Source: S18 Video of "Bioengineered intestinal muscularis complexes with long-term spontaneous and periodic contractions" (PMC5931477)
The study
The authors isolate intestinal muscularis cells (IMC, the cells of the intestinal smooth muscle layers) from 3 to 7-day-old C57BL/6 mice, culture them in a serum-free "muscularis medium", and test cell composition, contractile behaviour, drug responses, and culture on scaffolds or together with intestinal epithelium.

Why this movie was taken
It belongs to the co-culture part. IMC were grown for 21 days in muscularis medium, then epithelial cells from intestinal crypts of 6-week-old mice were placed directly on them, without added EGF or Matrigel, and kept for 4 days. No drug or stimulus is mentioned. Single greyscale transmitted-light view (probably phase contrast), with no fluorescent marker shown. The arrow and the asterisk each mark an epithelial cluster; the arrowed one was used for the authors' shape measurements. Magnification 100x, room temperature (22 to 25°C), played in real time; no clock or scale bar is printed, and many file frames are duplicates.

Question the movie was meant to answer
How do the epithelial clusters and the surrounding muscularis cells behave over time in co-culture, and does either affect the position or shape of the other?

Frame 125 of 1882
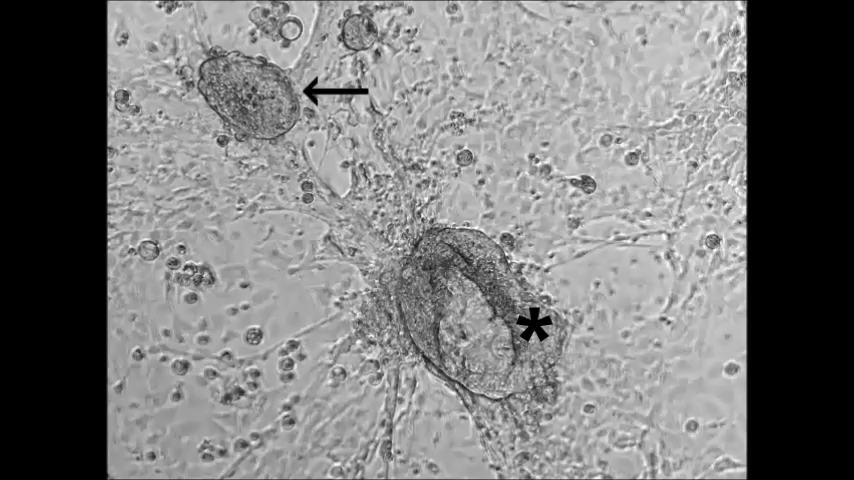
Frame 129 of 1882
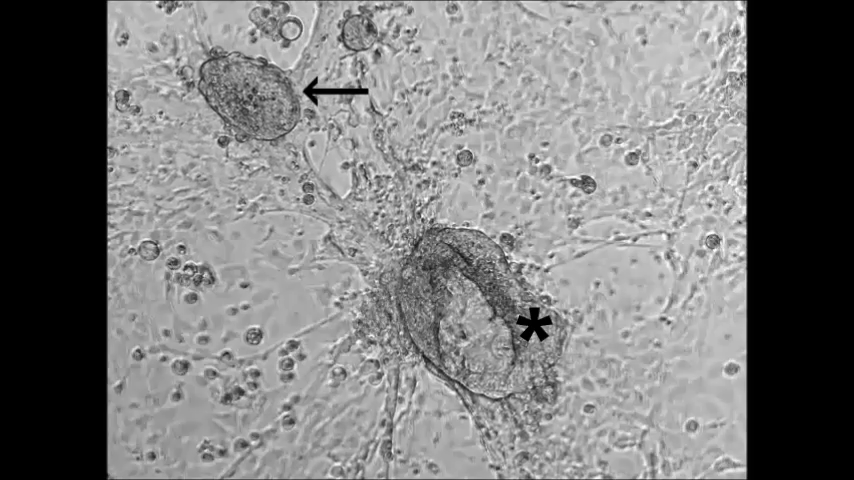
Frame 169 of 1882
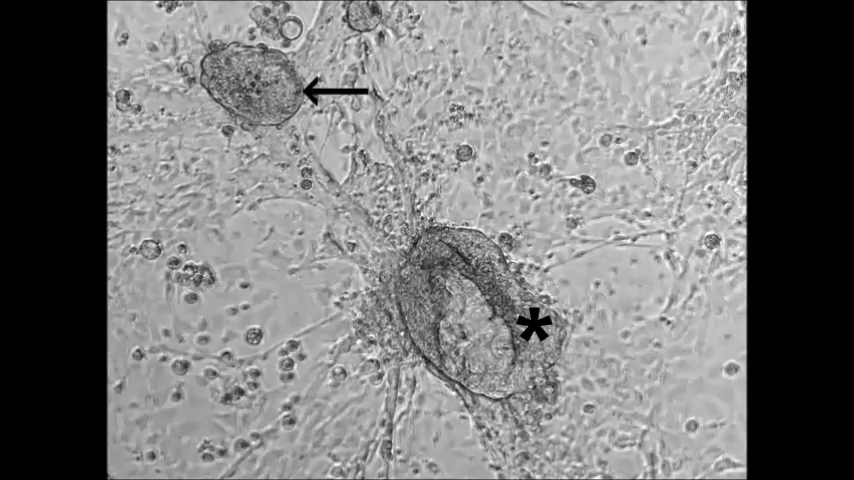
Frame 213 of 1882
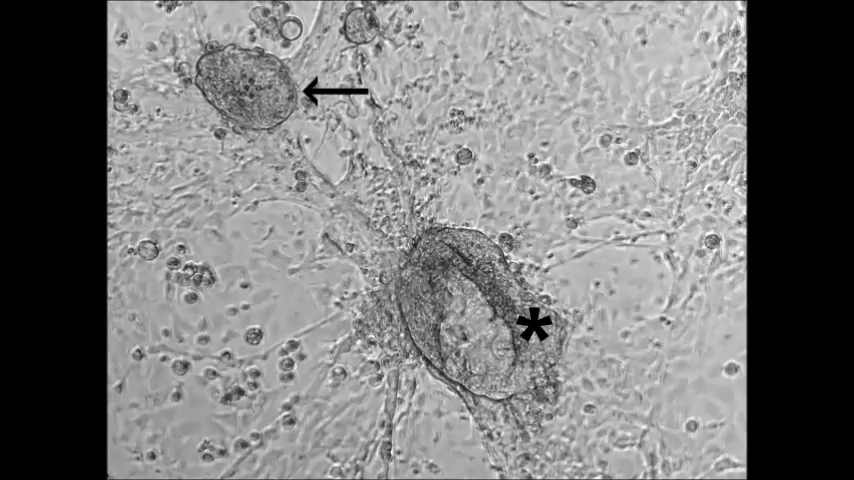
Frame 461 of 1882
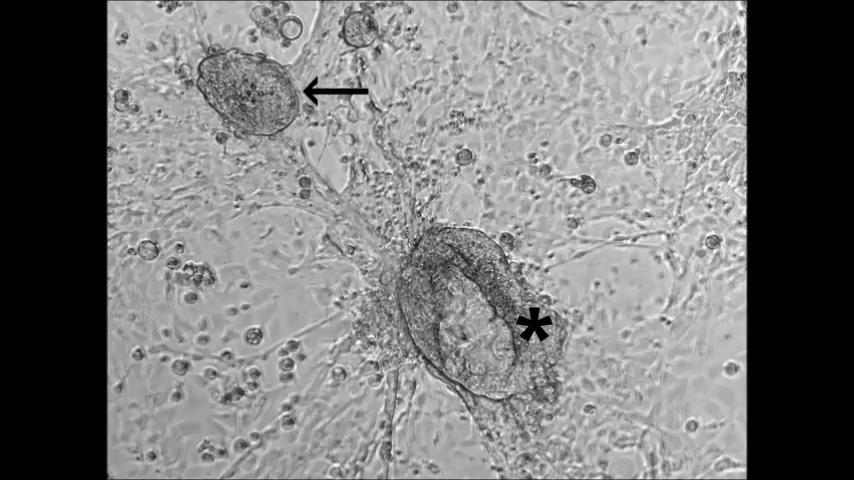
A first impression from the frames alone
Lateral contractions are locked to every second tract pull, then drop out. In the kymograph, sideways events follow the pulls peaking near frames 135, 353, 630, 853 and 1129. The pulls in between, near 250, 480, 750 and 1000, end plainly, so five consecutive events keep a 2:1 order. By the same count, later slots near 1360 and 1590 stay empty although the tract keeps its stroke. Excitable tissues show such 2:1 patterns when a driven region recovers too slowly to answer every beat, for example with weak coupling. The lateral patches may be followers that later fail altogether. Alternatives are an independent oscillator near half the frequency, stretch-triggered contraction with a long refractory period, or neural gating. Five events cannot exclude coincidence.

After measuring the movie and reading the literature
Side tugs follow every second muscle pull
In one film of cultured mouse gut muscle cells, five of five sideways tugs, coming from two different areas, each followed an every-second beat of a main contracting band and then stopped, but five events cannot separate true 2:1 following from a slower independent rhythm.

The tests that would settle the cause (a longer film, calcium in the side areas, pacing, gap-junction or nerve block) cannot be done on this movie. What follows is about timing, in one film, with five events.

Intestinal muscle cells in culture beat in patches. Here a band of muscle pulls the arrowed epithelial cluster toward a larger one at a steady rhythm. The first reader saw sideways contractions answer every second pull and later vanish.

The timing is real. Tissue away from the sideways motion gives fifteen complete pulls, 122 frames apart on average. Five of five strong sideways events begin 11–31 frames after half-rise of an alternate pull; none follows the four pulls between. In that trace they move tissue at 0.35–0.45 pixels per frame, against at most 0.08 in empty slots. Six more pulls then bring nothing, three of them in slots where an event was due. Two of those three were as strong as event pulls; the last was weaker. Drift and codec pulsing do not explain this.

The events come from two places: three contract at the top edge and two at the left, in the order top, top, left, top, left. Neither alone answers every second pull, so a single slow-recovering follower is too simple. The separation is not perfect: in both left events the cluster also rises faster than usual.

Are they locked? Event intervals track pull-pair intervals (r=0.95, or 0.83 with another timing rule; four intervals). A free oscillator near half the rate would look this locked about 1.3% of the time, before correction for picking the pattern afterwards. The delay shrinks over the last four events, as drift would give. Stretch alone is not the trigger, since the largest pull produced no event.

Only two of five other movies were testable, and neither shows a clean 2:1 lock. In S22, without epithelium, part of a sheet follows its neighbour on each beat and then skips to roughly every third, with one of six events off schedule and variable lags. In S12, neighbouring areas cycle about 12 and 25 times without locking.

The paper does not report this in the text and figures I read; Fig 7 shows one pulled cluster in two hand-picked frames. Dropped beats at weak coupling are described in mouse intestine and models, and chick organoids synchronise through smooth muscle. I judge it a small new case of a known behaviour: coupling with skipped beats about 50%, an independent rhythm in step by chance about 35%. Refractoriness is untested.

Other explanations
1) Independent slow oscillator(s) near half the tract rate, in step for five events by chance: about 35%. For: S12 shows adjacent areas near 2:1 without locking; a far-right patch in this movie moves at scattered phases (0.5, 0.66, 0.9, 0.43 for its four clearest movements); the lag drifts. Against: interval tracking and p about 0.01.
2) Stretch-triggered contraction with long recovery: about 10%. For: onsets fall during the pull, and even pulls exceed both neighbours in 4 of 6 cases at (480,430). Against: the largest pull (3.51 px at 1593) and a 2.93 px pull at 749 trigger nothing, so stroke alone does not gate it.
3) Nerve gating: about 4%. Not testable here; 10 µM TTX only slightly altered frequency in this culture.
4) Passive recoil, drift, splice or codec artefact: about 1%. Event speeds are several times those of plain relaxations, control ground is still, and contraction appears at the frame edge.

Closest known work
Nearest: PMC7494877 (passages opened), mouse small intestine, coupled pacemakers; at low coupling every few waves terminates (dislocations) and amplitude waxes and wanes; a subharmonic is noted. Same: a region failing to follow every beat. Differs: whole organ; no run of every-second responses ending in silence in the passages read. What is left as new: five alternate-beat events from two areas in one cultured sheet.
PMC4740389 (passages opened): model plus gut data, dropped waves at weak-coupling points; no cultured sheet.
PMC12373395 (passages opened): chick gut organoids with different rhythms become synchronised through smooth muscle; closest in-vitro system; no 2:1 in passages read.
PMC5931477 (source, opened): 1:1 calcium spread between clusters.
PMC11458798 (passages opened): embryonic mouse gut calcium waves; no such ratio in passages read.
PMC7600536 (abstract only): connexin45-deficient lymphatics, uncoordinated contractions.

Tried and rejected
Stage drift, keyframe pulsing and splices as cause: rejected. Pull size as sole gate: rejected. A stroke measure in the side tissue was discarded because recoil from lateral events contaminates its window. Half-rise event timing gave weaker r (0.83) than onset timing (0.95); both are reported. A locked 2:1 in S12: rejected. S22 as a clean replicate: rejected, one of six events off-lag and the other lags vary. Not run: long-record drift, calcium, pacing and drug tests (no data); displacement tracking of S2, S14 and S21 (calls spent).

